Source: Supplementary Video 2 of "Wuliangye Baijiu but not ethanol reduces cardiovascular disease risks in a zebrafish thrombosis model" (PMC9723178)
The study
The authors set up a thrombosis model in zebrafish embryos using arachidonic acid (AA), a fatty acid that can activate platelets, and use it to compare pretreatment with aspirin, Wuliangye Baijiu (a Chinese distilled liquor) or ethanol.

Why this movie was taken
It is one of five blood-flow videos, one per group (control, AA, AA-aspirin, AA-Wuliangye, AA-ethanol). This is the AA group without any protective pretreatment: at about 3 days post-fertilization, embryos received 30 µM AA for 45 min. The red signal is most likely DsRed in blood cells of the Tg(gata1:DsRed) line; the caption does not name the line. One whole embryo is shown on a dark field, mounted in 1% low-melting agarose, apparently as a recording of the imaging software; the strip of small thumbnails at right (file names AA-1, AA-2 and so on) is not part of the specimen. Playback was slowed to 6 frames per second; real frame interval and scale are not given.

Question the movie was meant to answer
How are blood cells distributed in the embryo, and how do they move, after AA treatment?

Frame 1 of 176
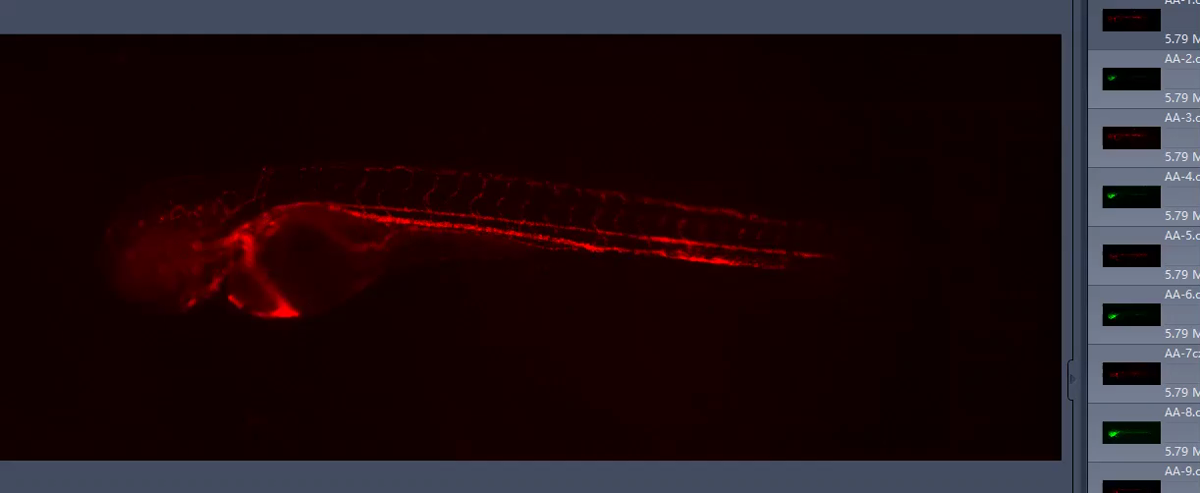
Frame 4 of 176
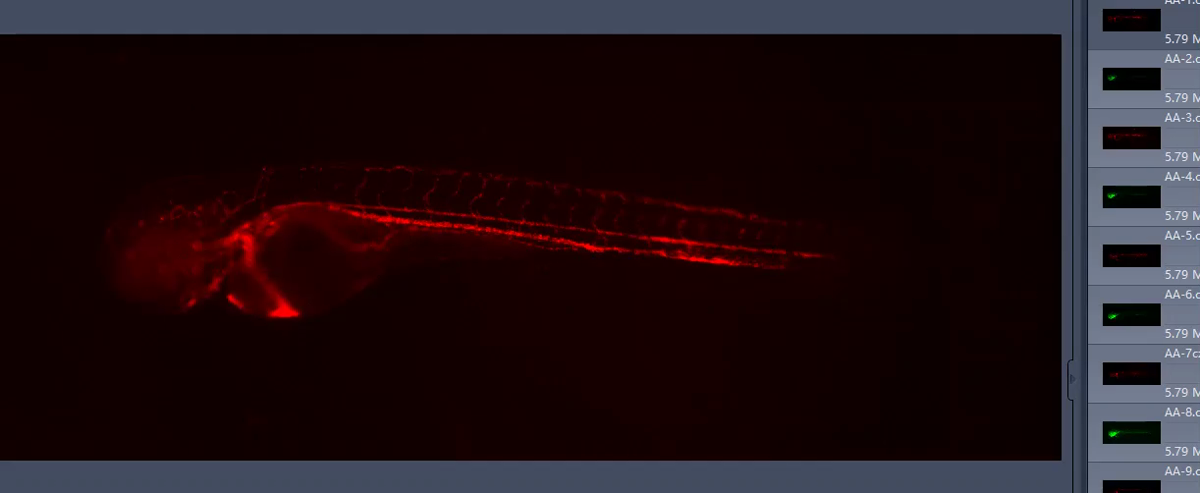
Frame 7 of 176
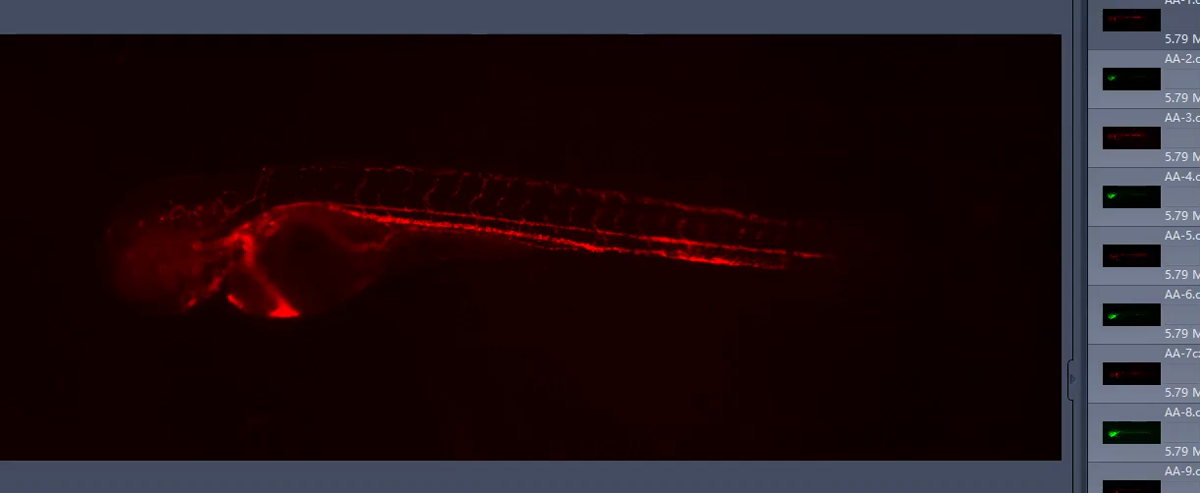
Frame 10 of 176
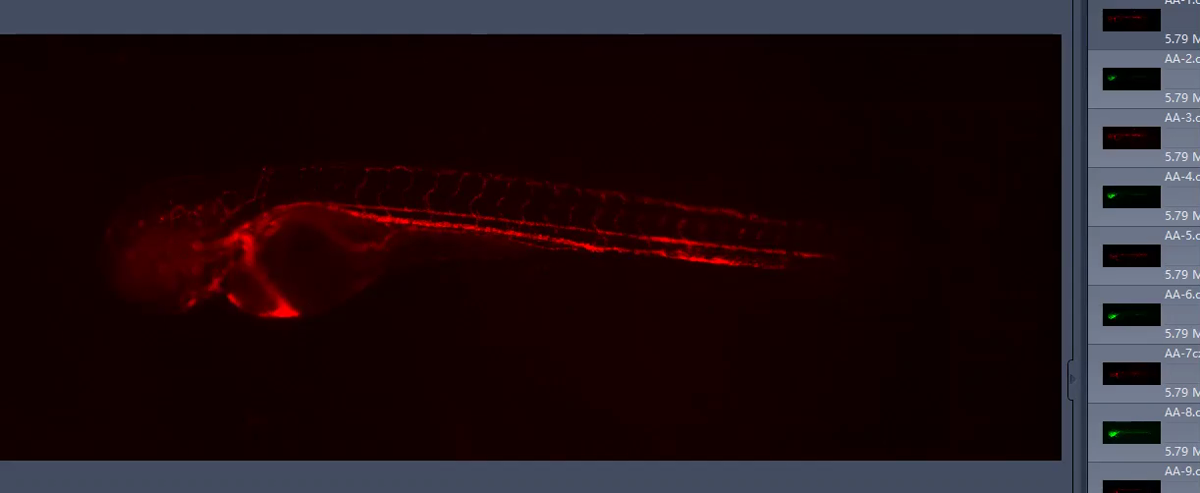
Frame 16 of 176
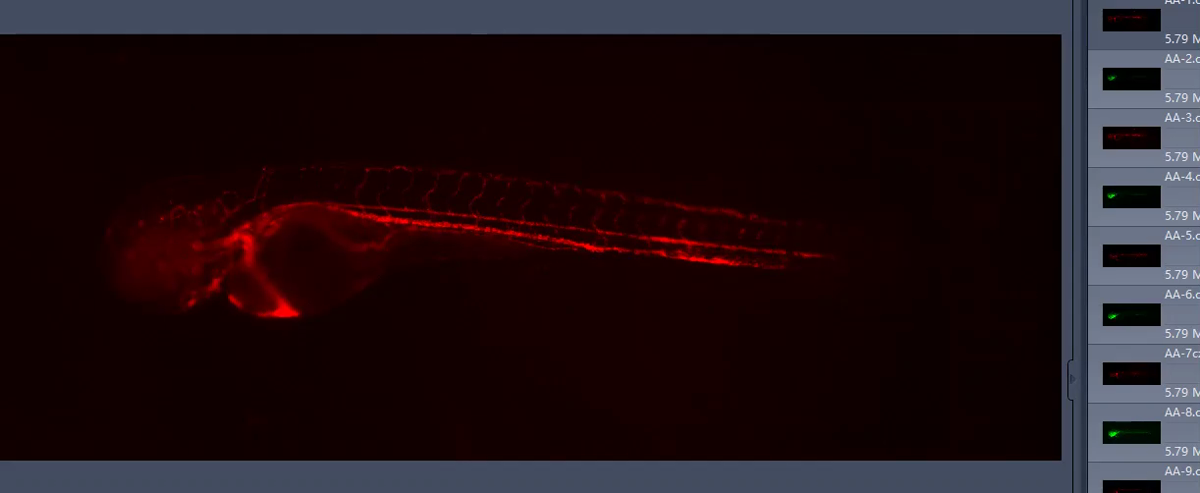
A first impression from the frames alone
The beating heart may slosh a small group of red cells between two pools with little net output. Seen: the tongue grows slowly from the wedge while the streak dims, then is lost suddenly as the streak tends to lengthen or brighten. This repeats about thirteen times, yet the wedge stays full and venous cells advance under one segmental spacing in the whole movie (my earlier measurement). The separating strands (about frames 58-60, 85-87, 127-132, 154-156) favour forward passage. They do not show that the same cells leave the streak forward, because its dimming during filling could be onward flow or backflow. Known: incompetent inflow or atrioventricular valves, or a high downstream load, allow rhythmic beating with little net flow. Inference: regurgitant or ineffective pumping would explain near-normal rhythm with very slow flow without requiring trunk clots.

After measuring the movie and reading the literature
Sparse red cells pass forward through slow-flow heart
In the one arachidonic-acid-treated zebrafish embryo shown, all 13 analysed beats brightened the pool ahead as the rear pool emptied, and blood in the trunk artery moved only one way, so the heart has real net output, though some backflow at the inlet or between its chambers cannot be excluded.

The tests that would settle this, single-cell tracks and imaging of both valves, cannot be run on this movie. Each beat is seen in three to five images and the venous wedge is 26% clipped. What can be asked is whether the beating heart in this one embryo has net output. It does.

The tongue ahead of the wedge fills and is lost 13 times, every 4.54 images (control 4.07). As it disappears the streak brightens in 13 of 13 events (8.3 expected by chance, p=0.004), and the bulb follows in 12 of 13 (p=0.012). A strand is visible across the gap on some beats, but the gap count, 11 of 13, is not significant (p=0.075). This is the order expected of cells passed forward.

The trunk supports it. Aortic cells drift tailward and venous cells return headward. In three aortic windows none of 53-58 usable steps went backward and 28 went forward, while the same test found 14 and 19 backward steps in synthetic oscillating flows. Speed times line brightness gives about 1350-2300 units per beat in the aorta and about 1800 in the vein, against 5472 leaving the tongue. Trunk flow alone is therefore about 25-40% of the packet; head and gill-arch flow are uncounted. Display gamma, depth and saturation make these figures rough.

Three measurements go the other way. At tongue loss the wedge rises slightly in 11 of 13 events, the lower cardinal vein rises in 11 of 13, and the whole-heart box loses signal in 11 of 13. The wedge rise is about 6% of the tongue loss, but clipping hides its true size. Partial backflow at the inlet or between chambers therefore stays possible, and the aortic test cannot see those valves.

Beyond x about 580 the vessels are packed and still, matching the paper's account of cells held in the tail and a depleted heart. The movie shows stasis, not its cause.

AA-Wuliangye, highest flow in Fig. 1H and moving to the tail, has the same wedge, tongue and streak, so this pattern does not by itself mean pump failure. AA-aspirin shows it partly; AA-ethanol is almost motionless; control has a compact, full heart. With one embryo per group, no treatment effect can be claimed.

The paper does not discuss valves, pericardium or stroke volume. Retrograde flow at the zebrafish AV canal is already measured in untreated embryos (PMC2773122). Related AA studies report the same slow flow and depleted heart. What remains new is only a beat count and rough budget in one embryo, so I score it low.

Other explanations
1. Slosh with little net output (about 5%): against it, one-way aortic steps, 0 backward against 14-19 in synthetic oscillation, and trunk flux of about 25-40% of the packet.
2. Net forward flow plus partial inlet or atrioventricular backflow (about 18%): for it, wedge and lower vein rise in 11 of 13 and the box falls in 11 of 13; the aortic test does not see these valves. Against it, the wedge rise is only about 6% of tongue loss (though clipped), and event averages with the earlier alignment were within about 1 SEM.
3. Wall motion or focus instead of transfer (about 5%; may contribute to any reading): strands in the gap and reciprocal changes argue against it, but the gap count is not significant.
4. Aliasing of a faster beat: 4.54 images here, 4.07 control, 4.54 aspirin, 3.25 Wuliangye; unlikely, but the real interval is not given.
5. Codec freeze explaining the tail: unlikely. The tail does change by 2.59 grey levels at the frame-129 keyframe, but its pattern does not shift there and vessel speed falls gradually to zero.

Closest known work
Nearest: PMC2773122 (opened, keyword passages): retrograde flow fraction at the zebrafish AV canal, about 35% of the cycle in 48 hpf controls, by fast imaging. Same phenomenon as proposed; differs in being untreated, younger and resolved, while this movie does not resolve it. PMC9723178 (source, opened): same embryo; fewer red cells in the heart and slow flow, no beat-by-beat transfer. PMC10198549 (opened, keyword passages): same AA model; same heart-down, tail-up result. PMC11509512 (opened, keyword passages): AA in the gata1 DsRed line; smaller cardiac red-cell area, lower heart rate, slower caudal artery. PMC8779957 (abstract opening only): vasopressin raises afterload and studies AV effects; a lead. Left as new: only the 13-event transfer count and rough flow budget in one embryo, which describe ordinary pumping.

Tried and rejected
Wedge level as an output gauge: rejected, 26% saturated. Reverse pulse: event averages showed none, per-event counts showed a small rise in 11 of 13; kept as open. First aortic step test kept the static pattern and was biased to zero; repeated with the time mean removed and synthetic oscillation. First 1-px displacement scan gave zero for slow flow; replaced by a sub-pixel estimator that recovered -2, -0.4, 0.4, 1.7 and 4 px. Wuliangye heart lag: too weak. Codec freeze for the tail: rejected. Searches 28, 31 and 32 listed no AA-zebrafish study of valve backflow.

